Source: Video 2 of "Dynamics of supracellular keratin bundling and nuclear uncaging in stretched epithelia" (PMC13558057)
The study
The authors grow confluent monolayers of MDCK epithelial cells on a porous membrane in a microfluidic device. Fluid pressure from the basal side lifts the monolayer off a low-adhesion circular footprint (80 µm wide), making a dome whose cells are stretched. They film keratin filaments for hours under sustained pressure.

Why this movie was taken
It is a close-up of one tricellular junction (where three cells meet) of a cell shown in Supplementary Video 1, in a dome held at a constant applied pressure of 200 Pa. Cells express keratin-18–GFP, which labels keratin intermediate filaments; the display appears inverted, so darker should mean more keratin. Green lines are the computed cell outlines (segmentation of a membrane marker), not a fluorescence signal. Confocal imaging; probably maximum projections of z-stacks. The printed clock runs from 10 to 650 min over 33 frames, so about 20 min per frame; clock zero is probably the start of pressure, but this is not stated for the movie. Scale bar 5 µm.

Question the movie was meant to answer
How does the distribution of keratin around a tricellular junction behave over time while the tissue is kept stretched?

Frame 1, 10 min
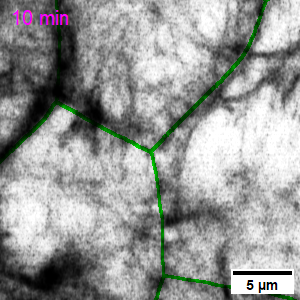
These MDCK cells carry a network of keratin filaments, reported here by keratin-18–GFP, that spans each cytoplasm. In resting MDCK sheets keratin forms a fine rim along the borders plus radial spokes running from desmosomes toward the nucleus (PMC8932528), so neighbouring networks make one mechanical continuum. Keratin bundles are compliant at small strain but stiffen and resist breakage when pulled far, whereas actomyosin carries much of the tension at short times. Keratin also turns over slowly, by subunit exchange, bundling and transport, so holding the dome at 200 Pa for hours tests whether the network stays put or reorganizes around the vertex where three cells pull on one another.

At 10 min the central tricellular junction is neither enriched in keratin nor cleared of it: a diffuse meshwork runs up to the vertex at about the same density as in the surrounding cytoplasm. The thicker bundles instead reach the bicellular borders away from the vertex. One in the right-hand cell ends on its border with the lower-left cell, and another meets the upper cell's border opposite a dense keratin patch, as expected if desmosomes couple the two networks, though no desmosome marker is shown. The neighbouring vertex toward the upper left is already keratin-rich, so junctions differ from the start. The large keratin-poor areas are probably wide meshes opened by stretch, or the space over nuclei; this frame cannot separate them.

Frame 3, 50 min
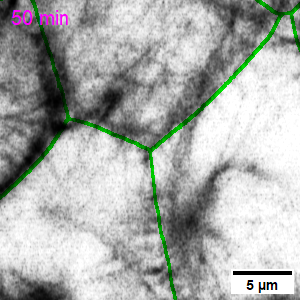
The keratin network is already coarsening and moving within its cells, so it is not simply frozen in its initial stretched shape. In the right-hand cell, the bundle that ended on the border with the lower-left cell has given way by 30 min to a dense patch a few micrometres inside the border. By 50 min a thick curved bundle runs from that patch into the cell, while the pale areas have become larger and emptier. Loose filaments have probably been gathered into fewer bundles, though stretch thinning the mesh, or some bleaching, could add to the fading.

The upper cell's dense patch has pulled back from the border and drawn out into an oblique strand, suggesting the network is under directed pull. Fine keratin strands now meet the lower-left cell's side of its border with the right-hand cell.

This border has lengthened as its far vertex left view, so the cells are still changing shape. The central vertex keeps its diffuse mesh, about as dense as its surroundings, so the coarsening has not yet emptied this corner.

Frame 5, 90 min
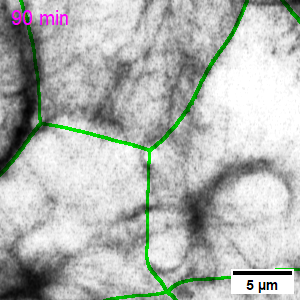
The keratin network is gathering into a few thick cables that meet at a dense node in the right-hand cell, and this node now appears linked to the neighbouring cell. At 70 min short strands ran from it to the border with the lower-left cell. By 90 min one thin strand lines up across that border with a bundle on the other side, as expected if desmosomes join the two networks and pull aligns them. The cable from the node now arches around a rounded keratin-free space about 6 µm wide, perhaps a mesh opening or an excluded organelle.

At the upper-left vertex, the left cell's keratin band has smoothed into an arc that cuts the corner, leaving a pale gap beside the vertex. A taut bundle losing its local attachment could do this, though a small outline error could exaggerate it.

The border below the central vertex has shortened since 50 min, so its earlier lengthening was reversible. The central vertex gathers no bundles; its diffuse keratin thins only in step with the cytoplasm around it.

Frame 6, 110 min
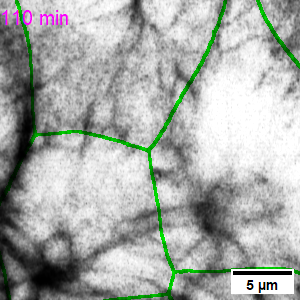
The keratin networks of the lower-left and right-hand cells now form a continuous mechanical path across their shared border, strengthening the earlier reading of coupling. The lower-left cell has gathered keratin into a dense node, from which a cable extends toward this border; it and a second strand line up with filaments leading to the right-hand cell's node. Pull transmitted through desmosomes probably aligns and bundles them, though neither force nor desmosomes are shown.

The arch around the right-hand cell's rounded clear space has broken up into a diffuse patch while its node persists, so cables can be remodelled within 20 min. The upper cell's dense patches have given way to thinner strands, some reaching or apparently crossing its borders.

Keratin again fills the upper-left corner, so the 90 min gap was transient or an outline error, not lasting detachment. Below, the near-fourfold meeting point has separated into two vertices. A small keratin spur lies just below the central vertex, which still carries about as much diffuse keratin as its surroundings, so bundling has so far spared this corner.

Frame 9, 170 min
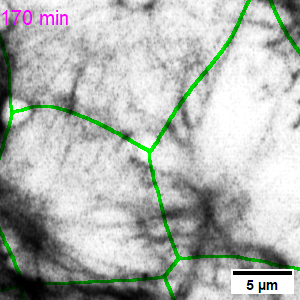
The keratin networks of three cells are pulling clear of the upper-left vertex. A pale notch there at 130 min becomes a rounded keratin-free space by 150 min, first on the lower-left cell's side, and by 170 min it surrounds the vertex, about 2 µm wide with a thin keratin rim. Tension focused where cells meet may be opening a small intercellular gap, but a vesicle or a hole in the keratin alone would look similar. Its steady growth makes the 90 min gap more likely to have been real, perhaps an early precursor.

The coupling across the border between the lower-left and right-hand cells has changed form: the long cables have given way to several short, roughly parallel strands that cross it to the right-hand cell's persistent node. Turnover has probably redistributed the link rather than severed it.

The border joining the two vertices has lengthened by about a quarter. The central vertex has lost its nearby spur and now sits in a small, paler clearing, possibly a weaker version of the same process.

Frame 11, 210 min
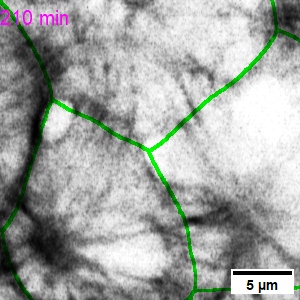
The cells are remodelling their contacts and their keratin together. Between 190 and 210 min the border shared by the upper and lower-left cells shortens by about a quarter, drawing the upper-left vertex inward. The left cell's thick keratin bundle moves with it and stays along the cell's edge.

The keratin-free space at this vertex has grown to about 3 µm long. It spanned all three cells at 170 min but now lies mostly within the lower-left cell's outline. That favours a vacuole or keratin hole in this cell over an intercellular gap, unless the outline follows one rim of a gap.

The border between the lower-left and right-hand cells lengthens by about a third. Its parallel strands merge by 190 min into one thick bundle that crosses to the right-hand node. By 210 min it ends densely on the right-hand side, facing finer filaments from the lower-left node, so the coupling probably persists unevenly.

At the central vertex, the clearing widens within the right-hand cell. Keratin within 2 µm of the vertex, level with its surroundings until about 150 min, is now down to roughly two-thirds of the local average, so this corner is losing keratin while bundles consolidate elsewhere.

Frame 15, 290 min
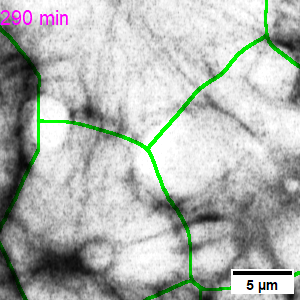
The stretched cells are opening keratin-free spaces at two vertices. The upper-left space grows steadily to about 4.5 µm long and spreads from the lower-left cell until, by 270 min, it straddles all three outlines. That makes the single-cell vacuole favoured at 210 min less likely. Two readings remain: an intercellular gap bridged by the outlines, or keratin withdrawing from the same corner in each cell. Keratin signal alone cannot separate them, because clear areas well inside the right-hand cell are just as empty.

The central vertex follows: its clearing enlarges in the right-hand cell, then by 290 min extends into the lower-left cell, edged there by a thin keratin rim. Keratin at the vertex has fallen to about a third of the local average. In the wider film of this right-hand cell, keratin declines over the same hour at its corners as a group while it builds up at the central node, so the clearing probably belongs to a cell-wide gathering of filaments into a star of bundles.

Keratin coupling is being rerouted. The lower-left node's long strand aligns with the right-hand bundle at 230–250 min, then fades, leaving a shorter bundle set back from the border. Meanwhile, strands aligned across the upper–right-hand border thicken on the right-hand side, probably marking a new load path.

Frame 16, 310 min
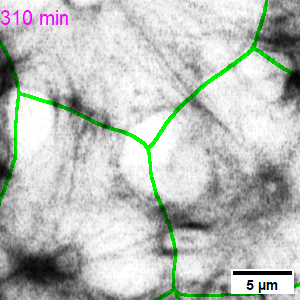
The central tricellular junction has now cleared keratin in all three of its cells: the keratin-free space has spread into the upper cell and grown in the lower-left one, leaving its palest core around the vertex, where almost no signal remains. In the right-hand cell the clearing has instead contracted, with diffuse keratin returning along its far side. This symmetry points to a shared cause at the junction: either keratin retracting from the same corner in each cell as filaments gather into bundles, or a small intercellular gap.

The upper-left space changes from oval to wedge-shaped and now lies mainly within the lower-left outline, with the vertex drawn at its upper corner. The outline has probably moved to one rim, so whether this space is a gap remains open.

The border between these vertices lengthens by about a quarter. Its keratin patch moves outward proportionally, so the contact itself probably extends. Fine strands below now align with the patch, while the upper–right-hand link persists as that border shortens, consistent with keratin coupling accommodating uneven deformation.

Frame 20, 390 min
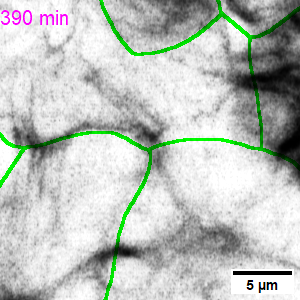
The keratin-free space at the central tricellular junction grows, then partly refills as the cells shift. By 350 min it is a round opening about 9 µm across, with a keratin rim crossing all three cells. By 370 min the remaining space lies mostly in the right-hand cell. At 390 min a thin keratin mesh has spread over much of it, but the area is not densely filled.

The dense keratin now touching the vertex is the upper–right-hand link. The link and the bundle crossing the lower-left–right-hand border keep their separation, while the traced vertex comes from about 5 to 1 µm from the link. The vertex has therefore moved, or been redrawn, onto an existing bundle, and keratin has not invaded the junction. Likewise the upper-left space shifts to the upper cell's side by 350 min, and at 390 min its vertex is drawn onto a keratin patch; the wider film of these cells still shows the clear space just beyond it. This reshuffling does not establish gaps that reseal.

The shift coincides with an abrupt change between 370 and 390 min, when keratin-rich neighbours move inward and the upper cell's depth roughly halves, from about 13 to 7 µm. The right-hand cell keeps its area (about 270 µm²), so this is local contraction or crowding, not a general loss of stretch. The bundle across the lower-left–right-hand border persists, so coupling survives.

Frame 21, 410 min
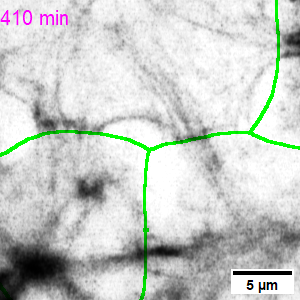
The upper cell has re-expanded, and the central tricellular junction again lies in a keratin-free space. The neighbours that crowded in at 390 min have retreated, and the upper cell's border with the lower-left cell has lengthened by at least a fifth. In the upper cell an arched keratin strand rims the space, and the palest part runs about 6 µm down the right-hand cell's side. A second space lies farther along the upper–lower-left border, beside the keratin patch there and near the vertex now out of view.

The traced vertex has returned to nearly 4 µm from the upper–right-hand strands, so much of the apparent reopening is the vertex coming off that bundle; the thin mesh that covered the space has also cleared. The right-hand cell enlarges by about 15%, so renewed stretch may have helped empty the corner, although that cell did not shrink when the mesh appeared.

The bundle between the lower-left and right-hand cells persists and joins a strand from the dense lower-left node, so their coupling probably survives this rapid shape change.

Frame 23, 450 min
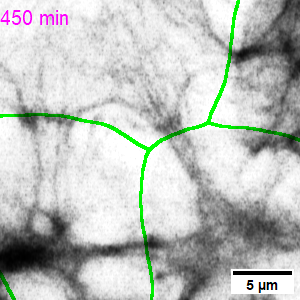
The cells are consolidating keratin into a frame of cables that bypasses the central tricellular junction and links their nodes across the bicellular borders. In the lower-left cell, the isolated dense patch moves about 4 µm toward the node and by 450 min joins it, with a keratin ring around a small clear space. That rate, about 0.1 µm/min, fits the slow inward keratin transport known in other epithelial cells, though cell deformation could contribute. Two thin strands now connect this node to a keratin patch on the border with the upper cell.

The node's cable to the right-hand cell is now more continuous. The upper–right-hand border shortens by about a third, while the upper cell's strands converge less than 3 µm from the vertex and continue as a bundle into the right-hand cell. Pull along these links probably gathers the filaments.

The vertex remains keratin-free: the upper cell's arch persists, but the palest space shifts from the right-hand to the lower-left side. This may be a moving gap or an outline choosing another rim.

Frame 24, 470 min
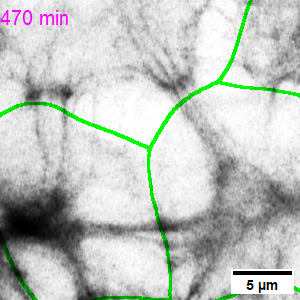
The keratin frame around the central tricellular junction holds together while the traced vertex shifts about 2 µm within it. In this view, which stays centred on the vertex, the lower-left node, the strands converging on the upper–right-hand border and the foci on the upper–lower-left border all move in roughly the same direction. The upper–right-hand border lengthens by nearly half, mostly between the vertex and those strands. The palest space, on the lower-left side at 450 min, now lies inside the upper cell's outline beneath its persistent arch. A real vertex shift is possible, but the outline switching from one rim of a gap to another now seems more likely.

The links themselves mature. The lower-left node compacts, filling its small clear ring. Its two thin strands now align with two distinct dense foci at the upper cell's edge, probably filaments gathered at desmosomal anchorages. The cable to the right-hand cell thins but stays continuous, so keratin coupling still bypasses a keratin-poor vertex.

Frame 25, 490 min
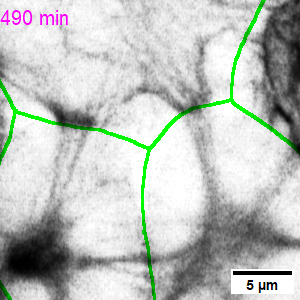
The three cells' keratin now forms a nearly closed frame around the central tricellular junction. In the right-hand cell, the bundle from the upper border has straightened into a continuous cable that curves past the node into the cable to the lower-left cell, bounding a smooth keratin-free space about 5 µm wide.

The lower-left node and upper cell's edge now lie about 15% farther apart. The node tapers toward its two strands, one of them faint near the node, and the two border foci have merged into one dense patch. Pull along the strands probably gathers filaments at a shared desmosomal anchorage.

The arch and lower cable stay about the same distance apart, but the traced vertex has shifted back about 2–3 µm toward the arch. This reversal strengthens the outline-switching explanation, so the vertex's moves are weak evidence of real movement.

A keratin-rich body, probably a compacted neighbouring cell, now presses in beside the right-hand and upper cells.

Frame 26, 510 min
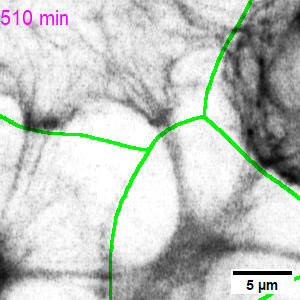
The three cells keep their keratin frame while the traced central vertex shifts about 2.5 µm within it, toward the upper–right-hand link. The upper–right-hand border shortens by about a third, yet its far vertex keeps its distance from the keratin link. The two border attachment sites also stay about 10 µm apart. The outline switching rims, rather than the contact contracting, again seems more likely.

The upper cell's fanned strands now converge on a compact, dense keratin focus at this link, continuous with the right-hand cell's cable. Pull from both sides probably gathers filaments at a shared desmosomal anchorage. The arch ends on this focus, and its fainter other end approaches the patch on the lower-left border.

The space beneath stays keratin-free. Below it, the lower-left cable now reaches a more diffuse keratin patch across the border, so that link is less sharply bundled.

The neighbouring keratin-rich body shows an internal meshwork, supporting its identity as a cell, but has not clearly advanced relative to the frame.

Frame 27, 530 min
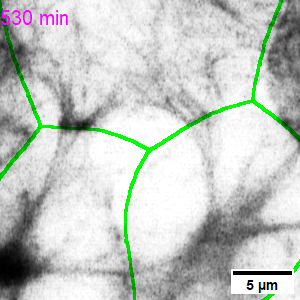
The keratin frame around the central tricellular junction stretches along the upper cell's edge, and its two anchorages now behave differently. The border attachment sites, steady at about 10 µm apart, move to roughly 11 µm. The compact focus at the upper–right-hand link loosens into faint, spread strands, and the right-hand cell's cable thins but remains traceable. The other patch stays dense on the upper–lower-left border, with a more distinct strand continuing to the compact lower-left node. Pull has probably shifted toward that side, although filament turnover or slippage at the first anchorage could also explain the asymmetry. The focus seen at 510 min was therefore transient, not lasting maturation.

The traced vertex swings back about 2–3 µm away from the upper–right-hand link, accounting for most of that border's apparent lengthening by about three-quarters; outline switching again seems likely. The space stays keratin-free, rounded and bounded by arch and cables, so resealing has not recurred.

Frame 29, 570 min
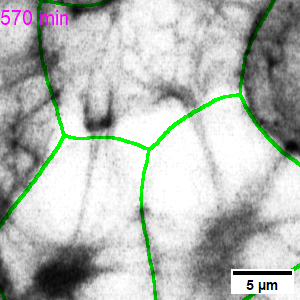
The tissue narrows around the central tricellular junction while its keratin links become thinner. The left and right vertices flanking the upper cell approach steadily, from about 18 to 15 µm apart, and the two anchorages move from 10.5 to about 8 µm. Keratin landmarks and outlines shrink together, so this is probably real contraction or crowding by neighbours, not outline switching alone.

Unlike at 390 min, the keratin-free spaces stay open and spread beside the strands, so contraction alone does not reseal them.

The lower-left strand fades to a thin, straight filament, although its node and anchorage remain about 13 µm apart. Turnover or withdrawal of filaments toward the node explains this better than lengthening. The anchorage becomes a dense bracket fed by two parallel bundles from the upper cell, about 1 µm inside the outline; pull from that side probably gathers them. The arch condenses at the upper–right-hand link. The lower cable no longer visibly reaches the right-hand cell, so that coupling has weakened.

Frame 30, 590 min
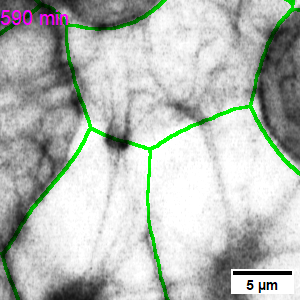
The upper cell keeps shrinking while its keratin links thin rather than break. The vertices flanking it come from about 15 to 14 µm apart, the same pace as since 530 min. Its border with the left cell also shortens by about a fifth as keratin-rich neighbours crowd in, so either active contraction or compression by them could be responsible.

The lower-left cell is drawn out instead: the near edge of its node now lies almost 2 µm farther from the anchorage. The strand between them becomes fainter and beaded and splays into fine filaments near the anchorage. Elongation probably now adds to the turnover favoured at 570 min, though node compaction could also widen the distance.

The dense anchorage now straddles the outline, so its 1 µm offset at 570 min was probably a tracing effect. The traced vertex again shifts within the frame, by about 2 µm toward the upper cell, and its surroundings remain keratin-free. Thus the coupling still bypasses this junction, through sparser filaments.

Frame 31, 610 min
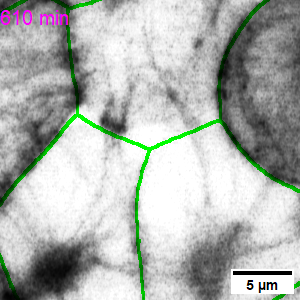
The upper cell is now being squeezed narrower and drawn longer, rather than simply shrinking. The vertices flanking it close from about 14 to 12 µm apart as the keratin-rich left neighbour and the rounded right-hand one both press in, each by somewhat under 1 µm, while its far edge moves away by at least 1.5 µm. Its keratin deforms with it: the arch steepens toward the cell's long axis, and the two anchorages come about 1 µm closer together.

The lower-left cell's stretch partly reverses, with its node roughly 1 µm closer to the anchorage, yet the connecting strand stays faint and frayed. Shortening therefore does not restore it, which favours filament turnover or loss over simple thinning by elongation. The node also sends a thin strand to the right-hand cell's border; because this region lay near the edge of view earlier, it may not be a new link.

The traced vertex slips about 1 µm away from the arch, exposing its keratin-free space inside the upper cell's outline.

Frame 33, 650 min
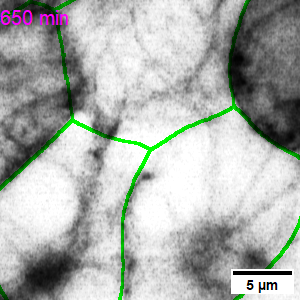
The upper cell narrows further, then springs back, while keratin rebuilds the link that had faded. Its flanking vertices close from about 12 to 10.5 µm at 630 min as the keratin-rich left neighbour pushes in by about 2 µm, while the rounded right-hand one holds or yields slightly. At 650 min they part to nearly 14 µm as both neighbours draw back, the left one more, so squeezing is again reversible.

In the lower-left cell, the frayed strand thickens by 630 min, carrying nearly three times its earlier keratin signal, and becomes a broad, nearly continuous band by 650 min, with about seven times that signal, joining node to anchorage beside a rounded keratin-free space. Thickening begins before the rebound, so renewed stretch alone cannot explain it; filament recruitment or bundling is likely. This corrects the 610 min inference of loss: the thinning was recoverable.

Meanwhile the arch loosens and spreads toward the upper cell's right side, and the upper–right-hand link remains faint. A small keratin focus appears in the right-hand cell about 2 µm from the central vertex, possibly a new anchorage. The vertex itself ends keratin-poor, at about a sixth of the local average. Since its clearing, keratin has mostly bypassed this junction through links that are repeatedly rebuilt.

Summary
Keratin filaments span each MDCK cell and, in epithelia generally, join neighbouring networks at desmosomes. In this dome, held at 200 Pa, the network kept rebuilding. At 10 min a diffuse mesh reached the central tricellular junction at about the same density as nearby cytoplasm, and it still did at 150 min. Meanwhile, by 90–110 min, filaments had gathered into dense nodes and cables that lined up across the border between the lower-left and right-hand cells. Keratin-free spaces grew at the upper-left vertex from about 130–150 min and around the central one from about 170 min; by 310 min almost no keratin remained within 2 µm of the vertex, and the space reached about 9 µm at 350 min. At 390 min, as neighbours crowded the upper cell, a thin mesh partly covered the space and the traced vertex shifted onto an existing bundle; by 410 min both changes had reversed. From 450 min, cables and an arch framed the clearing. Links thinned as the upper cell narrowed (570–610 min), but the lower-left one thickened strongly by 650 min. Keratin coupling therefore probably persists through turnover of individual links. Tension, desmosomes and membrane gaps were not shown directly.

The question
Largely answered for this junction. Keratin does not accumulate at the vertex; it is lost from it. Relative to the surrounding 11 µm, keratin within 2 µm of the vertex stays near 0.9–1.1 until 150 min, falls to 0.7 at 210 min, 0.3 at 290 min and 0.05 at 310 min, and then stays at or below 0.3. The one exception, 390 min, arises because the traced vertex sits about 1 µm from the upper–right-hand bundle. In the wider film of the same right-hand cell, its corners pooled together behave alike: keratin there drops from about equal to that along the edges to less than half by 310 min, while the centre brightens into a star-like node whose arms end mainly on bicellular borders. Bleaching is an unlikely explanation, because mean signal in that wider field is the same at 10 and 650 min, although unknown display scaling limits this check. The movie cannot settle whether cell membranes also part at the vertex. Without an unstretched control or force measurement, it cannot show that stretch causes the loss; the right-hand cell's area actually falls by about a third between 110 and 650 min.

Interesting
1. Keratin-free corners may be the natural by-product of bundling: if filaments anchored along bicellular borders pull together into a star, the corners empty. The study's own simulated stretched cell does this without any gap. Confidence is moderate. The rival reading, a reversible intercellular gap, is weaker, because clear areas inside cells look just as empty and the spaces were not shown to reseal at 390 min. Raw membrane and ZO-1 z-stacks, plus a fluid-phase dye, would test this.

2. The lower-left link frayed by 590–610 min, then its keratin signal rose nearly threefold by 630 min, while the upper cell was still narrowing, and about sevenfold by 650 min. This suggests that filament recruitment repairs links, rather than stretch simply re-straightening them. Confidence is moderate; filaments moving into focus could contribute. Photoconvertible keratin would separate new assembly from transport, and laser cutting would test whether the link bears load.

3. The upper cell is squeezed from both flanks: both neighbours press in by 610 min, the left one alone drives the narrowest point at 630 min, and both draw back by 650 min. The right-hand neighbour is a rounded, keratin-rich cell that stays round for at least 160 min in the wider film, which makes an ordinary mitosis less likely than contraction, compaction or early extrusion. Confidence in the shape coupling is moderate, but in its cause low. Chromatin, myosin and caspase reporters would distinguish these.

